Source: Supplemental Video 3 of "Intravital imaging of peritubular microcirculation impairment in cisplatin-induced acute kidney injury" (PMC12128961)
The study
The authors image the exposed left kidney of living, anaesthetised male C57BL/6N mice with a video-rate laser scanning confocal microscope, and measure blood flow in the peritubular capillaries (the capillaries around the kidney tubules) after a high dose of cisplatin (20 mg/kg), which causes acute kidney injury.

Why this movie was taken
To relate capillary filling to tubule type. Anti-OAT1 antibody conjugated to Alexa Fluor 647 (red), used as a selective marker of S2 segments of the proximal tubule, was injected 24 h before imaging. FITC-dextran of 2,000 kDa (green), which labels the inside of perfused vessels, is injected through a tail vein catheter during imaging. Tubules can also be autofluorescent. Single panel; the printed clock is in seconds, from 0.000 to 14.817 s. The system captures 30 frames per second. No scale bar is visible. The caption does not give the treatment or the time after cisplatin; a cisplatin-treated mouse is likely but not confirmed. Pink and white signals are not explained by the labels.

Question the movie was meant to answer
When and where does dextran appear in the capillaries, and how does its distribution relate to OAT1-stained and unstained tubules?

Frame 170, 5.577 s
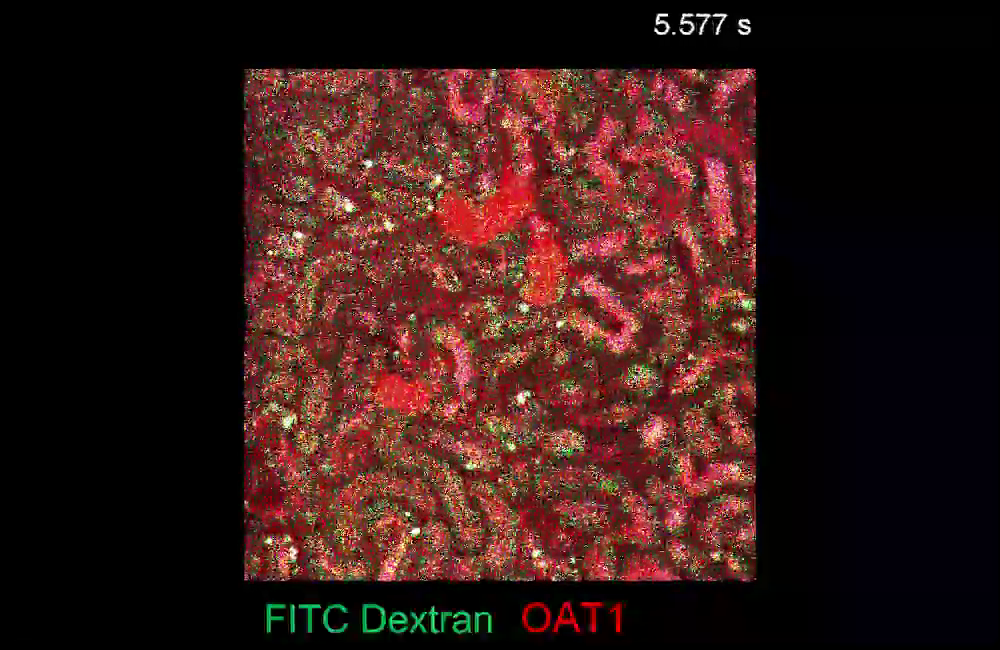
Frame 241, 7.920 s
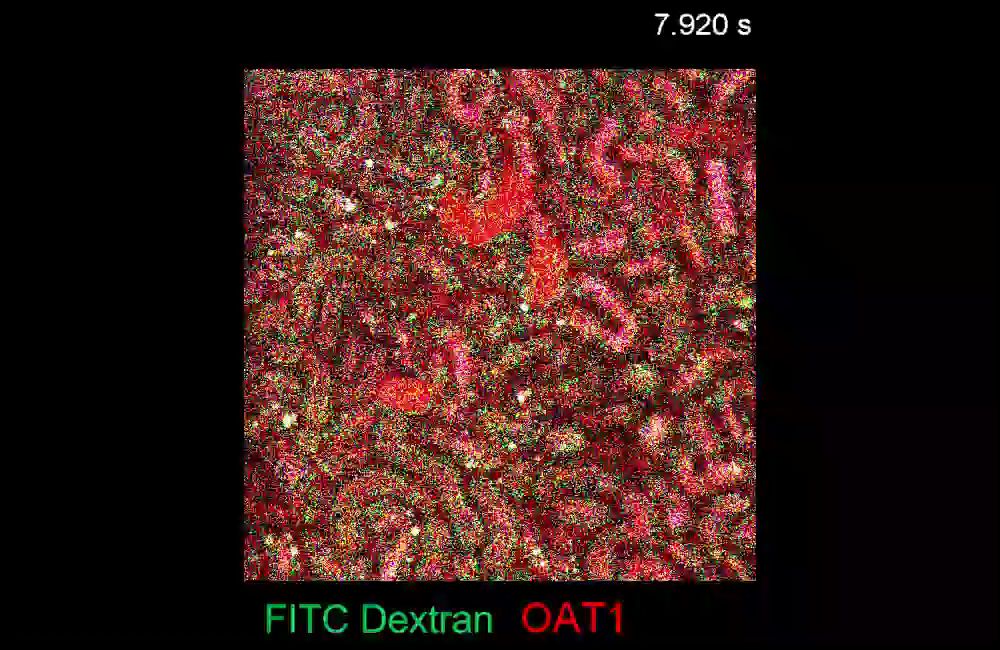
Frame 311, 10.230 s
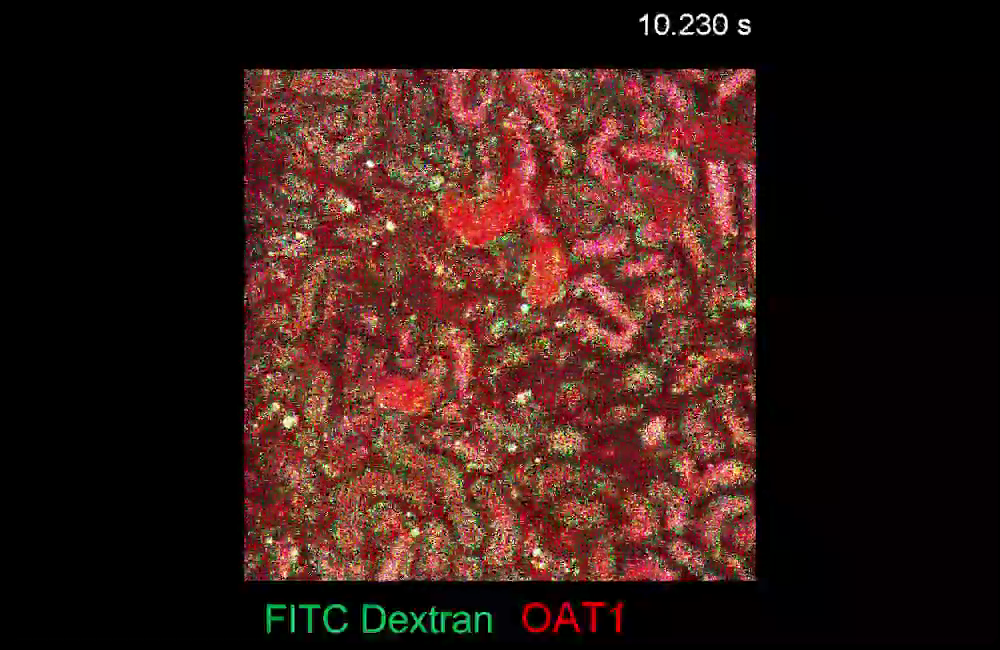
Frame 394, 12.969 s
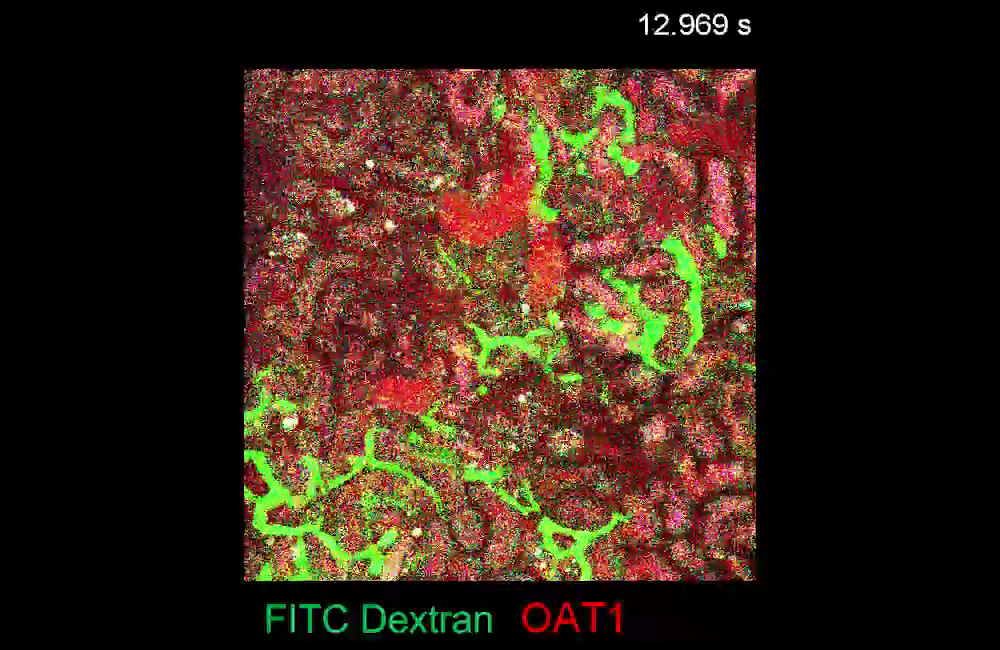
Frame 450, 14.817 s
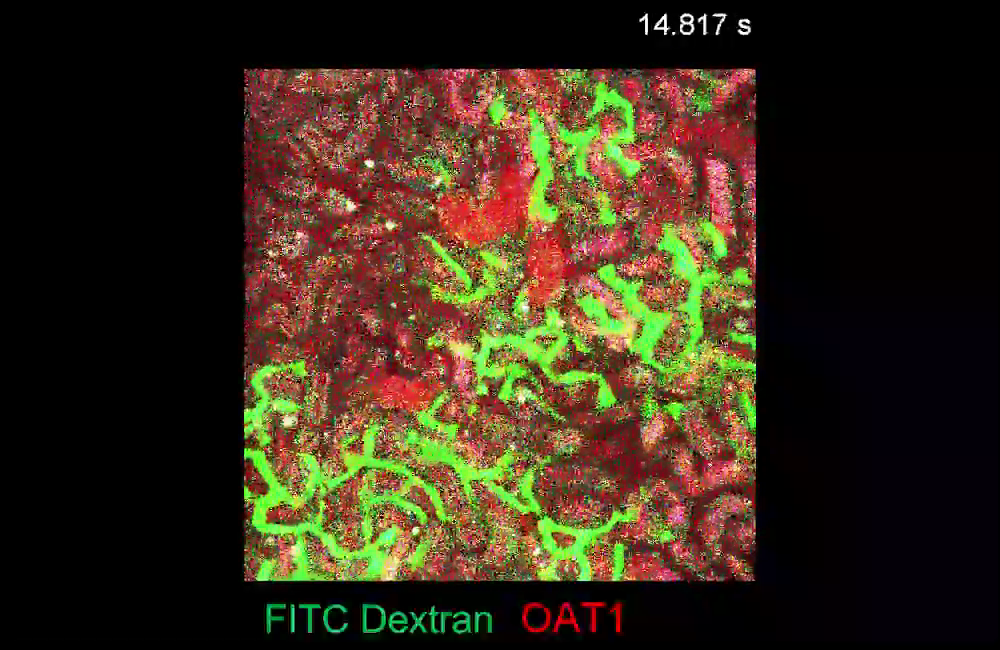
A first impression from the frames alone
Neighbouring capillaries fill about 3 s apart while distant groups light almost together. Seen: dextran appears nearly simultaneously (about 10.5 s) in two widely separated places. In the kymograph, a branch only a few tubule widths from the hairpin channel stays dark until roughly frame 425-430. Inference: filling order does not follow distance across the surface. This fits separate efferent arteriolar territories, long paths below the plane, or temporary plugging by blood cells that later gives way. A branch that opens late is more informative than one that stays dark, because it shows that at least some patchiness is delay and not permanent blockage.

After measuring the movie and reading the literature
Patchy, staggered filling of kidney capillaries
In one movie of a mouse kidney, dye reached two capillary patches about 0.4 mm apart within about 0.1-0.2 s of each other, while one small branch about 0.08 mm from one of them filled about 3 s later; why it was late cannot be told from the movie.

Two tests count against the simplest story and come first. If dye merely advanced along the capillaries, arrival should follow path length inside the lumen; none of 7 connected vessel groups did so better than smooth random maps. If the stagger belonged to injury alone, it should be missing from controls; it is missing in 1 of 2 PBS panels.

What is seen is firm. In this single movie dextran starts in several separate places. The lower-left mesh and the hairpin basin, some 400 um apart, reach half brightness at frames 330 and 333. One small branch about 75 um below the basin does so at frame 421, 2.9 s later. Keyframes, drift, repeated frames and noise do not account for this. But five nearby sites fill in between, at frames 392-413, and the closest lit vessel precedes the branch by only 0.3 s. Across the field, arrival times resemble each other within about 60 px and are unrelated beyond that.

In Video 1, vessels filling more than 3 s after the first make up 0.5% in PBS, 10% at 24 h and 60-71% at 48-96 h after cisplatin. In Video 8 the figures are 26-33% in PBS+IgG, 76-96% in Cis+IgG and 32-42% with anti-CD11b. Some of that PBS signal looks like tubule, which I could not separate. Each panel is one animal, and the treatment of the mouse in the present movie is not given.

The cause is untested. Separate inlets with slow, uneven flow remain the best reading (about 0.6): there are several foci, and later sites rise more slowly over 258 sites (rho 0.50). At the red-cell velocities the paper plots for 72-96 h, 3 s is about 270-540 um of path, possibly below the plane. A plug or constriction giving way is not excluded (about 0.2): the late branch rises in 1.26 s, and only 5 of 54 late sites are as sharp. A faint ramp from frame 392 and the bridging neighbours speak against it. No blood cells are labelled, and there is no repeat bolus or depth stack.

The reader's modest point stands: some patchiness is delay, since filled area was still growing when the movie ended. The paper shows delayed, patchy filling and field-level time to peak (Figs 1, 3, 5; Supplemental Fig. 2B) but no per-vessel order. Patchy capillary loss is known after ischaemia (PMC8947765). What is left as new is the fill order in one field.

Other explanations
1. Plug or constriction in branch A that opens: about 0.2, raised from my first estimate. For: A's rise (1.26 s) is sharp for a late site; only 5 of 54 sites arriving at frames 400-432 rise in <=1.26 s, their median is 2.13 s; nearby late sites take 1.8-2.3 s. Against: a faint ramp from frame 392; 5 nearby sites fill in between; A's rise matches early vessels (1.0-1.4 s) and (362,330) rises in 0.96 s at frame 392. The paper finds neutrophils do not obstruct, but red cells and platelets are unlabelled here.
2. Upstream pericyte or arteriolar narrowing slowing a territory: not separable from the best explanation; seen in ischaemia (PMC8947765).
3. Ordinary anatomy without injury: about 0.13 (a possible contributor). Video 1 PBS speaks against, Video 8 PBS+IgG does not.
4. Focus change: about 0.05; shifts are a few px and filled vessels stay filled.
5. Compression or threshold artefact: about 0.02.

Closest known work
Nearest: PMC12128961 (opened, the source): same movie, delayed patchy filling after cisplatin as field averages. Left as new: only the within-field order and the 3 s lag of one branch.
PMC8947765 (opened by passages): constriction-linked unperfused cortical peritubular capillaries after ischaemia; slices, no filling times.
PMC9113743 (opened by passages): rat renal surface vessels can come from different branches; flow oscillations, no bolus or cisplatin.
PMC6475880 (opened by passages): casts of postglomerular capillaries; static; its reference Yamamoto 2002 on peritubular videomicroscopy was not opened.
PMC5743021 (abstract only): cisplatin disturbs renal microvascular flow velocity.

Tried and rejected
Keyframe timing, repeated frames and drift as causes: rejected. One wavefront over the surface: rejected. In-lumen front propagation: not supported, 0 of 7 against surrogates. 'Absent in PBS': held in 1 of 2 PBS panels; my earlier by-eye statement that Video 8 PBS fills together is withdrawn. First Video 1 map overstated late pixels in Cis24, mask 94.5% of the field; repeated in a check. Slow rise of A as evidence against a plug: withdrawn, since A is sharper than most late sites.

